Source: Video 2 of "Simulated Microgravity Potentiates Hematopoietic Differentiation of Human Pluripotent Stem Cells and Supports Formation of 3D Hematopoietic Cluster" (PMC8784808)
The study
The authors differentiate H1 human embryonic stem cells towards blood stem/progenitor cells in a three-step, chemically defined protocol on Matrigel (mesoderm induction, days 0-2; hemogenic endothelium progenitor induction, days 2-4; blood progenitor induction, from day 4). Cultures are kept either on a random position machine that simulates microgravity (SMG) or static in normal gravity (NG), and compared.

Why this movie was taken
The text cites Videos 2 and 3 together for culture morphology on day 7. The file has no descriptive caption and the frames shown carry no label, so whether this one is NG or SMG is unsure. It is a single grey transmitted-light view that looks like phase contrast, with no fluorescent marker. The first and last frames show different fields, so the view probably moves across the dish; this is not stated. No clock, frame interval or scale bar is given.

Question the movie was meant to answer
What do the cells look like at this stage, and how are they arranged in the culture?

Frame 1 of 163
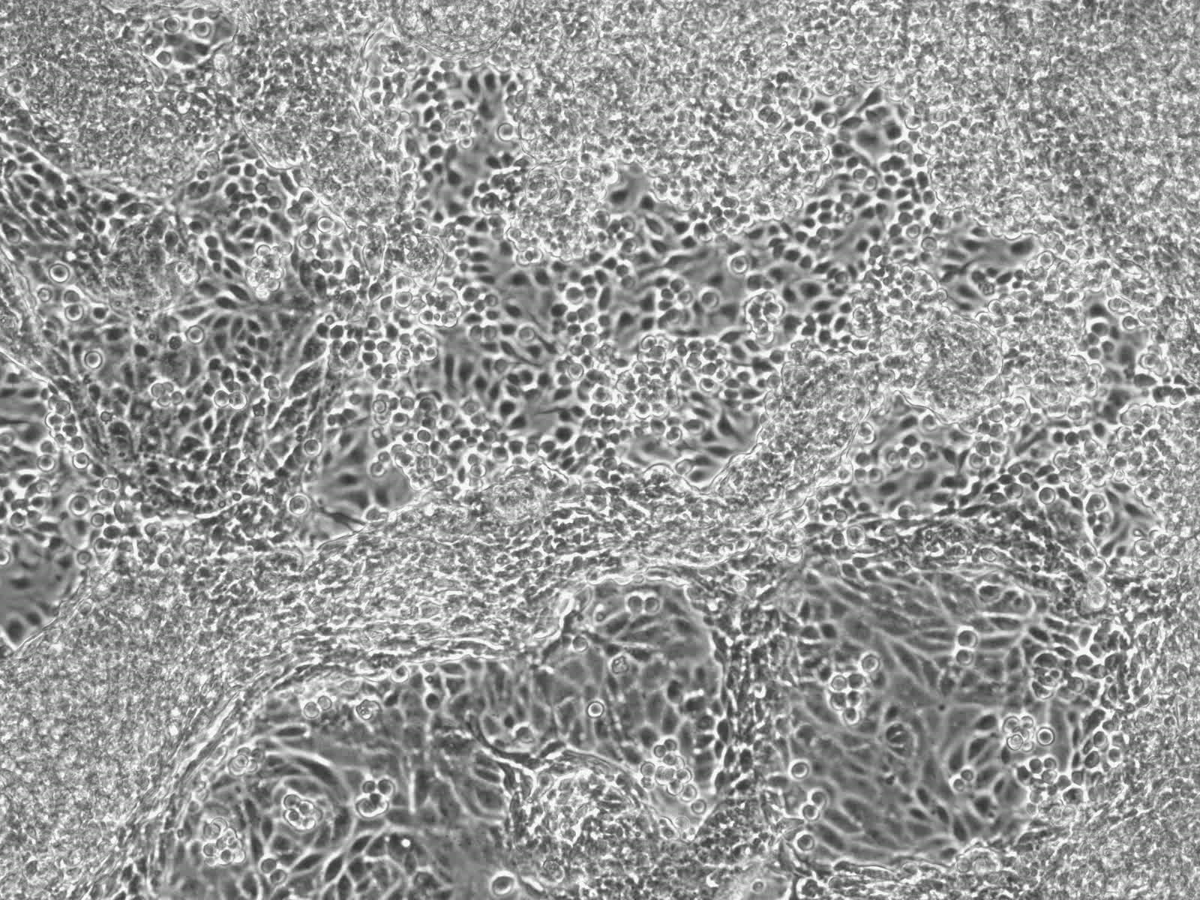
By about day 7, this human embryonic stem cell culture is probably making blood progenitors from an adherent layer. In related cultures, mesoderm gives rise to hemogenic endothelium, flat cells gripping the matrix and their neighbours. Under the transcription factor RUNX1 some of them shut down endothelial genes, loosen their junctions, round up and detach: the endothelial-to-hematopoietic transition. The study asks whether simulated microgravity alters this output; which condition this dish had is not stated, and no marker identifies the cells.

The culture is now crowded and patchy. In the thin areas, flat polygonal to spindle-shaped cells form a continuous sheet, in places aligned in streams, as endothelial or stromal cells would be. Round cells sit on this sheet singly, in pairs and in grape-like clusters, their bright halos in phase contrast showing that they stand tall and are weakly spread. Such clusters fit newly emerged blood progenitors that have divided or stayed stuck together, though one still frame cannot show where they arose, and some single round cells could be mitotic or dying. Between the thin areas, cells pile into thick ridges and broad mounds too dense to resolve individually, probably multilayered colony remnants or heavily packed round cells.

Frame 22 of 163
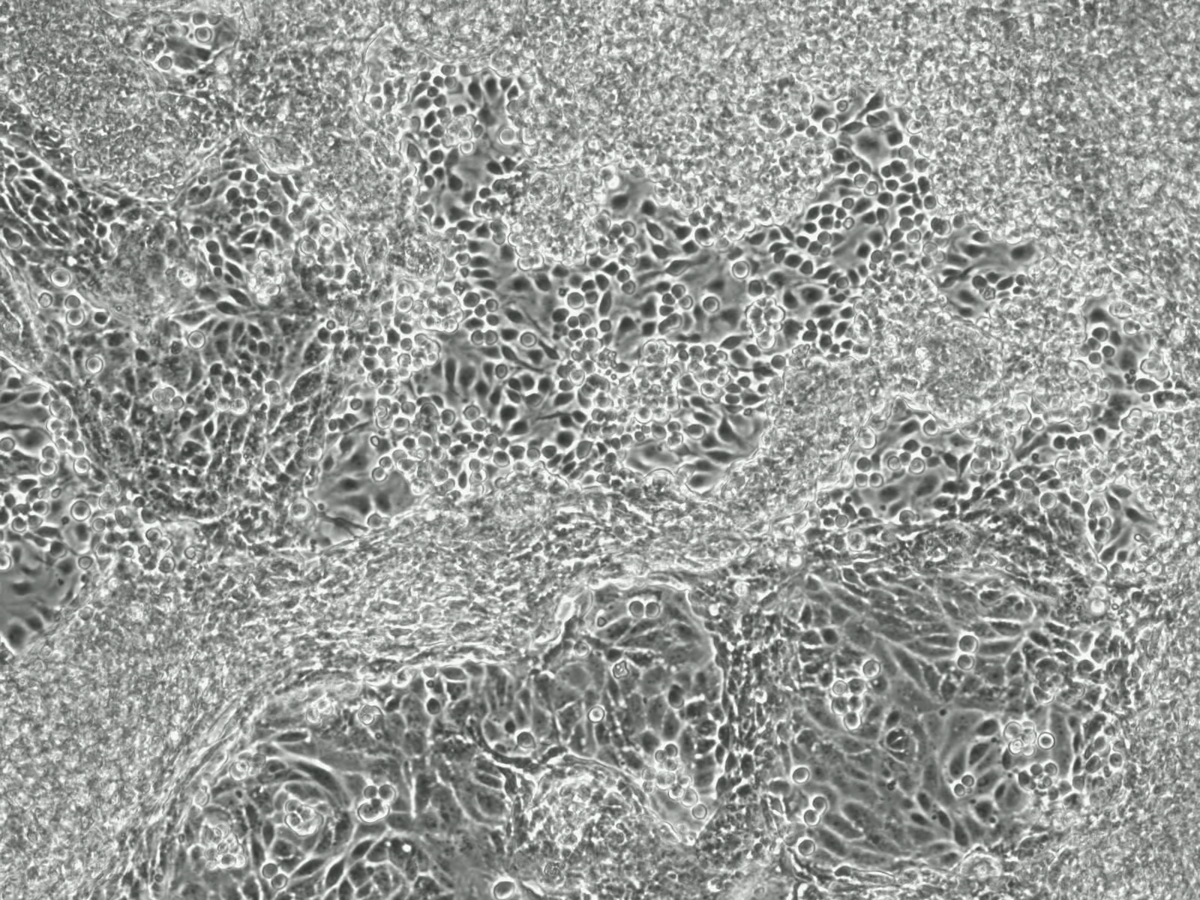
The culture holds still over this interval: the same round cells, clusters and sheet borders stay in place, with no clear division, detachment or migration. The interval is probably too short for an endothelial-to-hematopoietic transition, which in other cultures takes hours.

Only the focal plane changes, and it reveals the culture's depth. As the flat sheet blurs, cells in the ridges and mounds sharpen into small, packed, rounded or elongated bodies. By the current frame the sheet is crisp again and the mounds have dissolved into haze. The mound cells therefore lie at a different level, presumably above the matrix-bound sheet, which supports multilayering. Many round cells in the thin areas sharpen together with the spindle-shaped cells, so they rest on or among them rather than floating high above. That fits cells that have rounded up but remain loosely held, though without markers blood identity is still a guess.

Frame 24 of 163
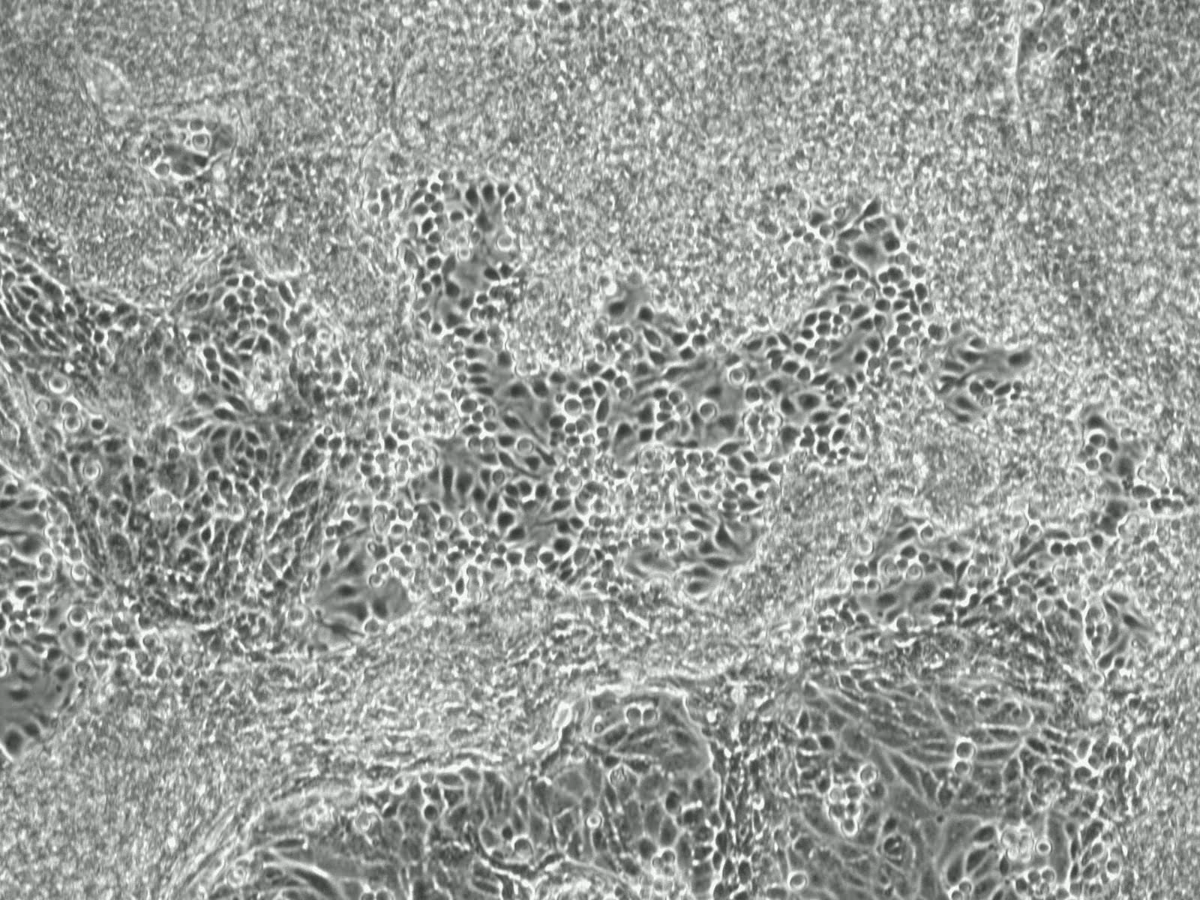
The culture itself does not change here: the dish slides under the objective, and the round cells, clusters, spindle cells and mound borders all shift together by the same amount, so none of this is migration. The round cells' steadiness is only modestly informative. Pairs and grape-like clusters on the sheet keep their places relative to the flat cells beneath as the stage moves, whereas cells suspended in the medium might drift or lag. This fits cells held by the sheet or by one another, but cells that have merely settled onto the sheet could travel with it in the same way.

The newly exposed area is mostly more of the dense, probably multilayered growth, with another thinner patch beginning beyond a sharp border. The sheet regions therefore look like windows within a largely thick culture. They also differ: some are crowded with round cells up to the mound edge, while others are mainly flat, aligned cells with scattered clusters. That could reflect uneven local blood emergence, or simply uneven colony density.

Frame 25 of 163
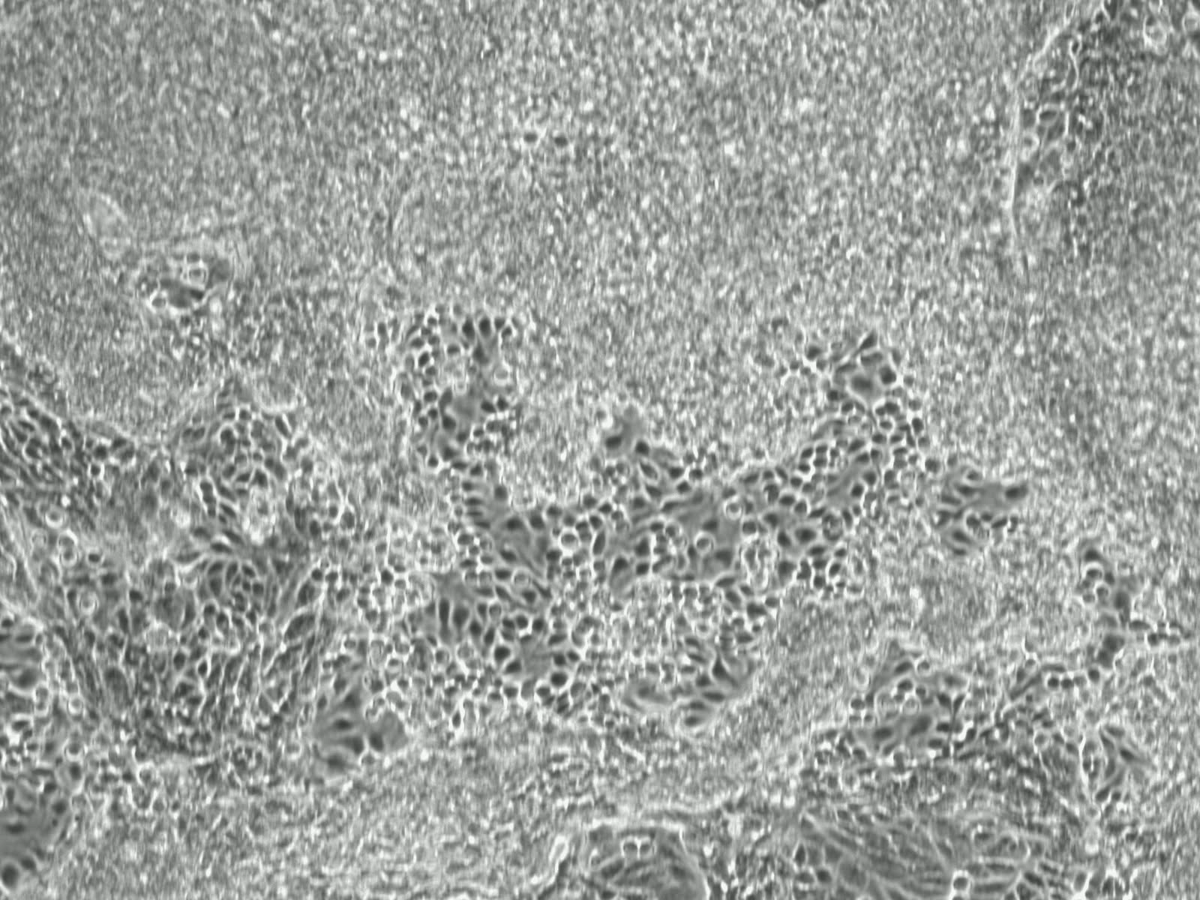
The cells themselves do nothing visible in this single step. The dish slides again and smears the fine detail, but single round cells, clusters and flat cells keep the same neighbours. This adds to the case that the round cells rest on the sheet rather than drift in the medium, although it cannot tell attached cells from settled ones, and a step this short could not rule out slow detachment.

The central thin patch, now seen whole, is an irregular, branching gap enclosed by dense growth. Its cells range from flat and spindle-shaped through plump ovals to compact round ones, often crowded together toward the mound margins. Such a series could be adherent cells caught at different stages of rounding up, as in an endothelial-to-hematopoietic transition, but it could equally be a mix of cell types or cells squeezed by crowding.

More of the second thin patch comes into view, with small round cells close to its bright, abrupt border. That edge probably marks a step in height, where a raised, cohesive cell layer ends.

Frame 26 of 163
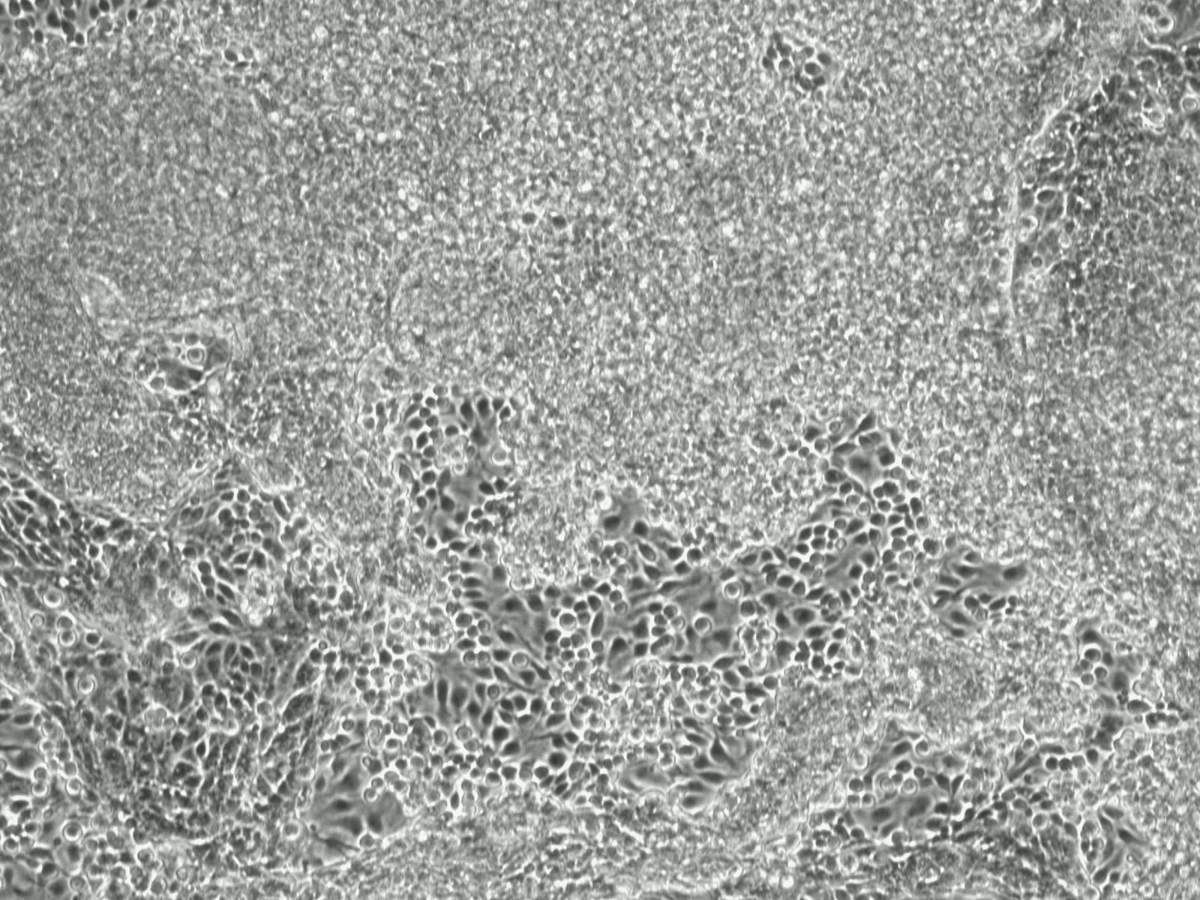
The culture stays as it was. The dish has only slid a little further, carrying round and flat cells together by about the same distance. Fine detail is crisp again, so the sharper outlines are not cells rounding up.

The clearer view adds to the picture of rounding cells. In the ridge beside the central thin patch, haze resolves into closely packed small round cells, so at least some dense growth is crowded round cells rather than a uniform colony mass. Nearby, elongated cells fan out around a common point and pass into plump ovals and compact round cells. This could be a local site where adherent cells are rounding up and multiplying, but crowding or colony organisation would look similar. A few single cells appear as bright rings, probably because they sit slightly above the sheet.

Small islands of distinct dark cells also come into view within the dense growth, so thin patches of varied size interrupt it.

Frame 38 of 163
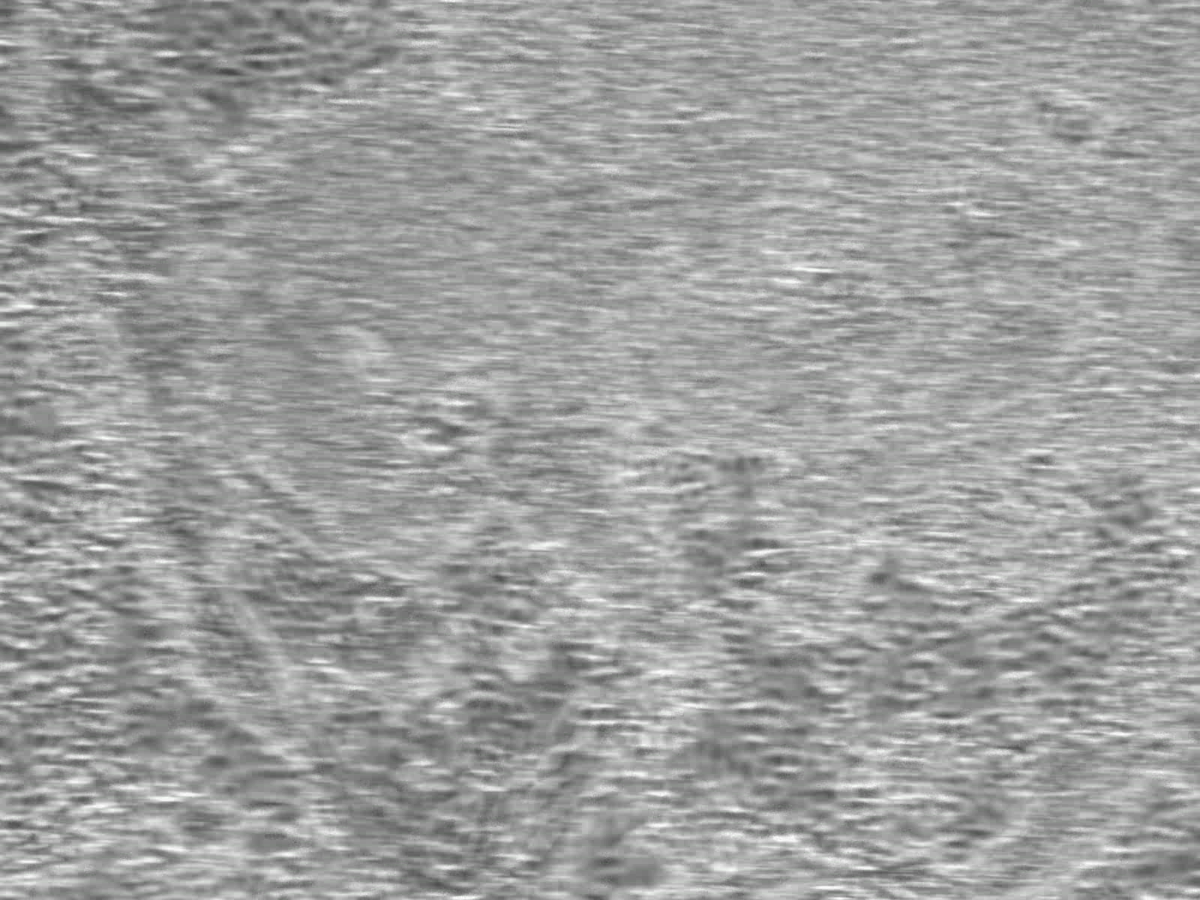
The culture again does not change; the same round cells, clusters and flat cells return to the same places after another pass through focus, with no visible division or detachment. That pass does separate the round cells by height. As the flat sheet blurs, many compact round cells in the central thin patch blur with it, so they sit at or near sheet level. Several grape-like clusters beside it instead keep crisp individual outlines, so they probably stand above the sheet. This refines the earlier note that placed round cells mainly on or among the flat cells. Raised clusters would fit blood progenitors multiplying after rounding up, though dying cells or clumps settled from the medium remain possible.

Most of the broad dense growth beside the mound also resolves, at this higher level, into a wide carpet of packed small cells with separate outlines, so it is crowded single cells stacked above the sheet rather than featureless tissue. The small island of dark cells within it blurs at the same time, so its cells lie lower, near the sheet. A smooth, broad mound stays finely granular at every level, perhaps because it is thicker or more compact. The final smear is the dish moving quickly, not cell migration.

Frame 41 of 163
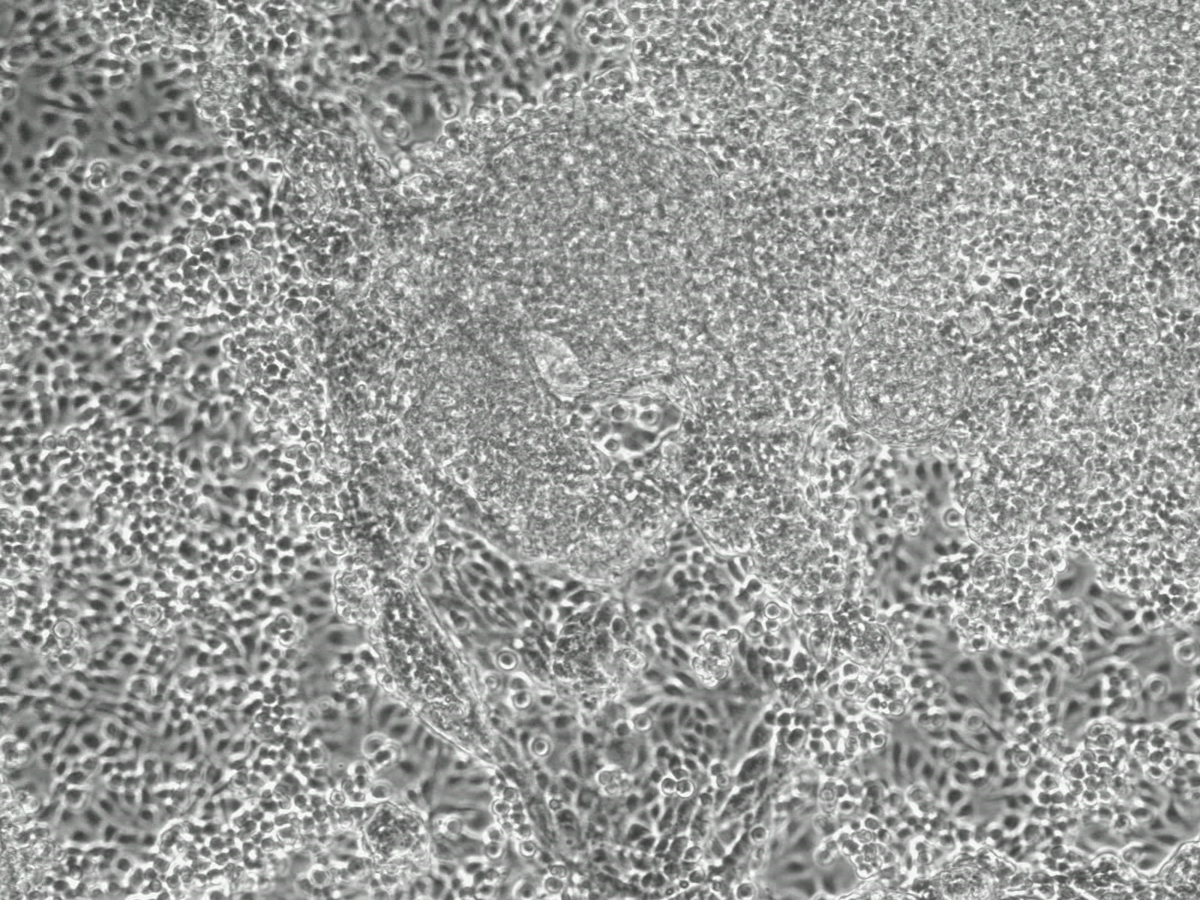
The cells again show no biological change: the dish slides, stops briefly and then slides a little further, carrying round cells, flat cells and mound together. Now that the smear has gone, the tissue's organisation is clear. A broad, finely granular mound, probably many cells thick, encloses a small opening in which several round cells lie over a flat, dark floor. Some round cells therefore occupy enclosed pockets, either because they arose there or because the surrounding growth trapped them.

Alongside the mound, aligned spindle-shaped cells grade into polygonal ones, with a tight doublet and grape-like clusters among them. The doublet could be a recent division or two adhering cells; it does not change here. Beside these, long, thin borders frame a narrow ridge of packed cells, perhaps a sheet edge folded or pulled taut by cell contraction. Toward the far side of the ridge, compact cells, many of them round in outline, crowd together over a wide area; whether they lie within the flat sheet or on top of it cannot yet be told.

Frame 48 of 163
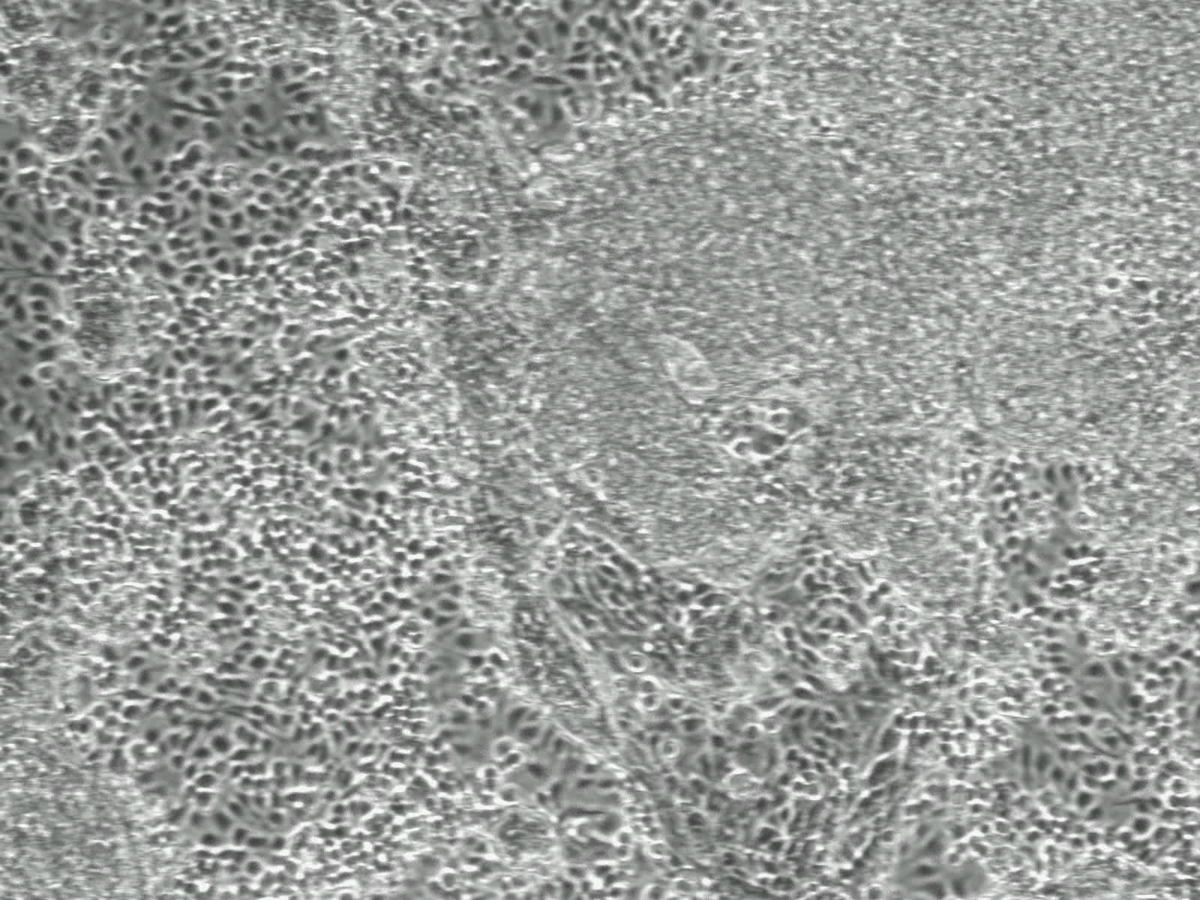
The culture stays biologically still, with no division, detachment or migration, but another pass through focus shows which cells rise above the sheet. As the sheet blurs, the grape-like clusters and packed round cells along the mound's margin beside the aligned cells sharpen into individual outlines, so both stand higher. The mound edge is therefore probably stacked, rounded cells, as expected if progeny accumulate without dispersing, though colony overgrowth would look alike. The tight doublet also remains distinct and unchanged, so whether it is a division remains unresolved.

The crowded cells beyond the narrow ridge instead blur almost together, then sharpen again as a mixture: closely fitted compact bodies, like cobblestones, that probably lie within the adherent layer, and bands of rounder cells with separate outlines. Rounding is therefore present there but does not involve every cell.

The final smear is the dish sliding again; it brings in more compact sheet and the edge of another dense, granular mass, so the mosaic of thin and thick growth continues.

